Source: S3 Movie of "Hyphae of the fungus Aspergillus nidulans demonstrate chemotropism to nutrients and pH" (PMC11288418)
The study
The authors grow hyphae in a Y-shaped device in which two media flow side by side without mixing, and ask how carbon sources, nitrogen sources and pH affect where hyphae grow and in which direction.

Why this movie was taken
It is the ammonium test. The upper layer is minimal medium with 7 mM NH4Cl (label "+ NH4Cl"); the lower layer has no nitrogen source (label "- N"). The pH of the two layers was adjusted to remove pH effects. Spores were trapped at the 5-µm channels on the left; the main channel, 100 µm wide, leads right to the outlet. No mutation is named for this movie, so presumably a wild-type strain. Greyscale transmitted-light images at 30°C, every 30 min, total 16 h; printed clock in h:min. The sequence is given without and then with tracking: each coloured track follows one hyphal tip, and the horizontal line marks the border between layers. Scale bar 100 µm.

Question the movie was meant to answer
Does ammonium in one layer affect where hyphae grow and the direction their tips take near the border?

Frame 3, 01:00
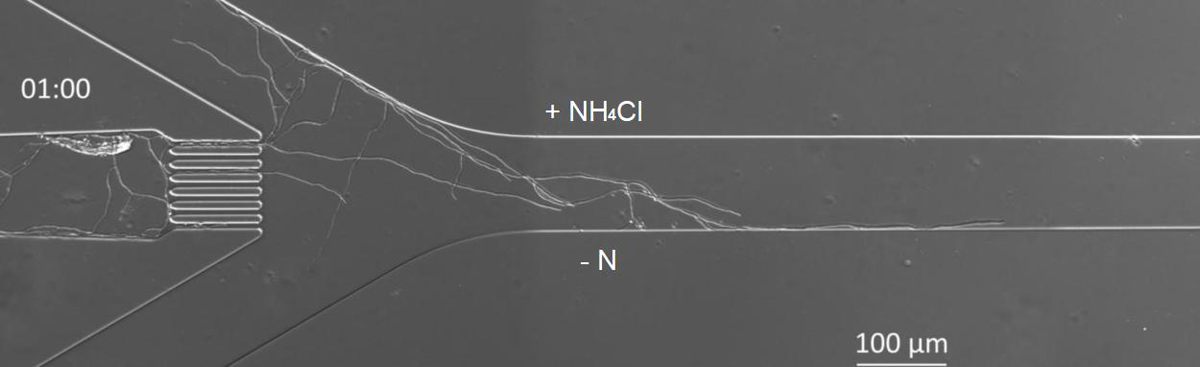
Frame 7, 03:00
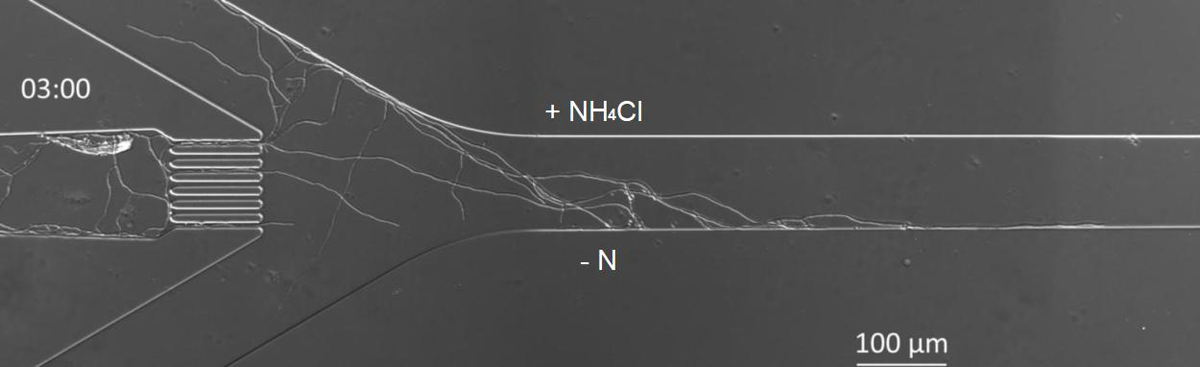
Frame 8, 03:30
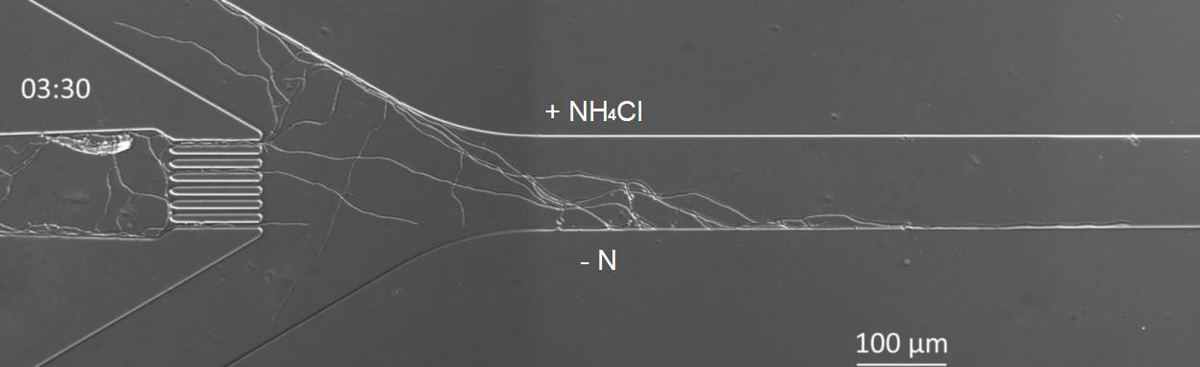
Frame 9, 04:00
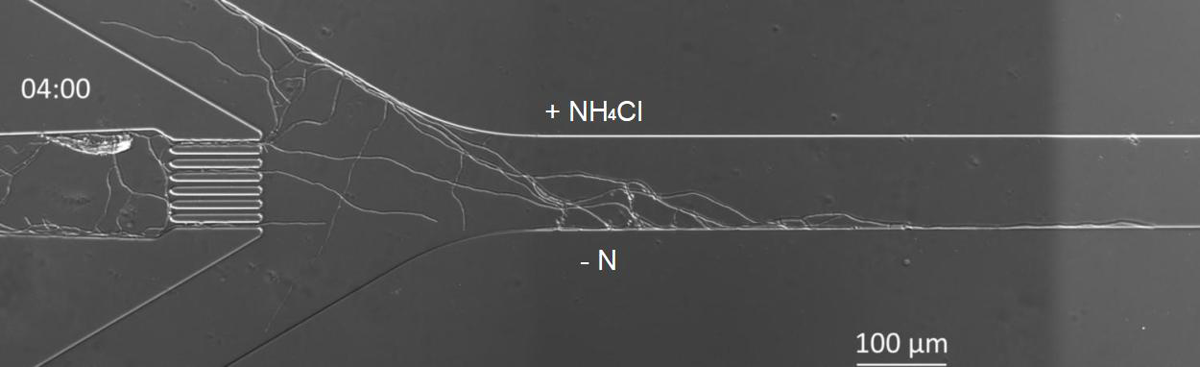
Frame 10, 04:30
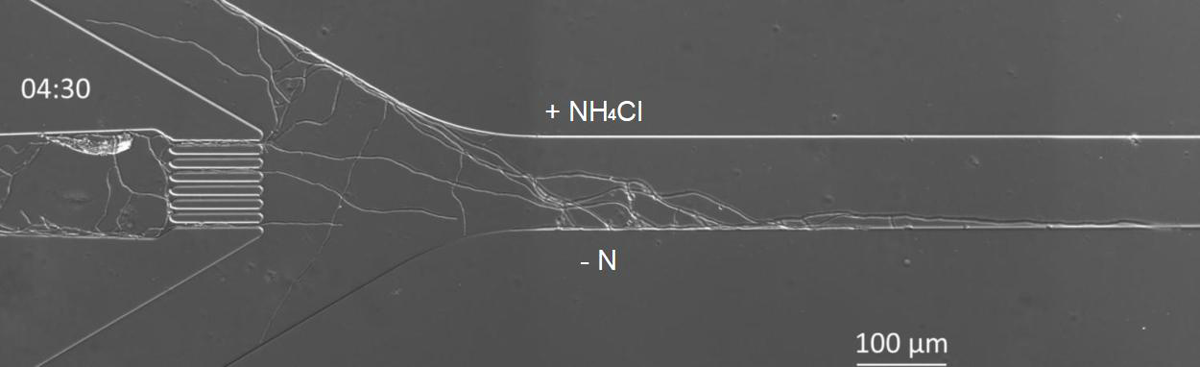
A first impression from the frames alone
The mycelium already bathed in ammonium adds little, while branching is concentrated in and beside the nitrogen-free half. Seen: the arm network present at 01:00 is still recognisable hypha by hypha at 16:01 and gains only a few extensions, while the mesh near the border and the nitrogen-free wall thickens greatly. Established: ammonium is a preferred nitrogen source, so richer medium might be expected to raise local branching. Inference: these compartments may act as suppliers that export nitrogen forward, nitrogen lack may promote exploratory branching, or old compartments may be quiescent or dead. The notes say the nitrate movie also ends denser on its nitrogen-free side, so a device or seeding bias is a serious alternative.

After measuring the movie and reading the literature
Fungal network lying in ammonium barely adds growth
In one 16-hour movie (1 of 1 with ammonium) the fungal network already lying in the ammonium-fed inlet added little new growth, while the nitrogen-free inlet filled up, largely with new threads arriving from the spore chamber; whether ammonium, age or the place of entry is the cause was not tested.

No test in this material separates ammonium from hyphal age and place of entry: there is one ammonium movie, no swapped inlets and no matched layers. What can be said is what grew where.

The first reader noticed that the mycelium lying in ammonium at the start hardly adds to itself while the other side thickens. The arm part is right, in 1 of 1 ammonium movie. Between 01:00 and 16:01 nearly all of the old arm skeleton stays in place and its length rises 1.4-fold; after 4 h it adds 7-12 um of new hypha per mm of existing hypha per hour, and three thresholds agree. The same measurement gives 88-590 in the upper arms of four other movies, so it can see growth where there is growth. The arm is not full: those arms end 1.7 to 5.7 times denser.

The second half needs correcting. The nitrogen-free arm grows 18-fold, but a large share is arrival: hyphae emerging from the lower trap channels go from none to six or seven, while the upper rows stay at two or three. In the channel the nitrogen-free half ends denser, yet its growth per existing length near the junction falls from 126 to 34 while that of the ammonium half rises from 25 to 139. Border crossings and overlap affect these rates. Even so, growth per length is not consistently higher without nitrogen, and 7 mM ammonium clearly permits new growth.

It does not repeat in nitrate: S4 is denser on its nitrogen-free side, but it started there, and its nitrate arm grows per length at least as fast. In S6 an upper arm stays nearly empty, by eye, without an ammonium layer.

The paper plots coverage for this movie and attributes the asymmetry to tips turning back. It counts branches for glucose; I found no such count for nitrogen. Two of its stills lean towards an ammonium effect: the upper arm is dense in the permease deletion at 7 mM and in wild type at 10 uM. One leans away: niaD15 has a sparse upper arm though it is said to show no chemotropism. Seeding, age and strain background differ among them. The plates branch more with nitrogen.

My reading: arrival from the lower channels plus the reported avoidance explain most of the asymmetry, and the quiet arm is most likely old mycelium behind the growing front, an ordinary condition. Export of nitrogen is possible (15N moves outward in Agaricus) but untested here. Seen: the static arm, the arrivals, the reversal. Inferred: every cause.

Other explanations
1. Device bias towards the lower side: S1, S2 and S5 fill the upper arm and the paper gives 5 +/- 4 for identical layers (n = 4), so a strong fixed bias is unlikely. In those three movies the upper medium was also the favoured one, so a mild bias is not excluded. Chance seeding in this run is not excluded; in S4 the starting mycelium was already on the lower side (2950 against 512 um). 20% as sole cause.
2. Dead, quiescent or sealed arm compartments: a tip extended upstream and a few branches appeared late, so not all dead; no viability stain. 20%.
3. Old arm exports nitrogen forward: plausible, but no tracer, and growth in the lower arm comes largely from the spore chamber. 15% as a contributor, not shown.
4. Nitrogen lack promotes exploratory branching: plates show less branching without nitrogen and the nitrogen-free near section falls from 126 to 34 um/mm/h. 10%.
5. Growth along the upper arm wall missed: bundles on the wall are outside the mask and thicken a little by eye; unmeasured, probably too small for a tenfold gap.

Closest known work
Nearest opened: PMC11288418, the source. Same: this movie, with more tips and coverage on the nitrogen-free side (S2C). Differs: attributes it to tip turning and does not treat the arm, arrivals or growth per length. Left as new: only the static arm, the arrivals and the reversal in the channel, from one movie.
PMC12783971 (passages opened): Agaricus bisporus moves ammonium-derived 15N from centre to periphery in axenic culture; makes export possible; other fungus, no branching.
Abstracts only: PMC7138781 and PMC5519613, apical compartments sustain their own growth, single second compartments behave differently; PMC3004950, autophagy in non-proliferating basal cells of A. oryzae; PMC2695808, septa of Schizophyllum commune close with environment. All make quiet old mycelium ordinary; none has a nitrogen contrast in its abstract.

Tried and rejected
A first contrast-energy mask merged dense hyphae and was replaced by a ridge filter on 2x frames. Strong fixed device bias: unlikely from S1, S2, S5 and the identical-layer control in the text. 'Nitrogen-free half branches more per length throughout': rejected, reverses after 8 h in the near section. Repeat in nitrate: not found. Arm already full: rejected by density. Wholly dead arm: rejected by late extensions. Individual branch origins were not counted; new length per existing length stands in for branching. S6 and the paper's stills were judged by eye. Literature was five searches, mostly abstracts.

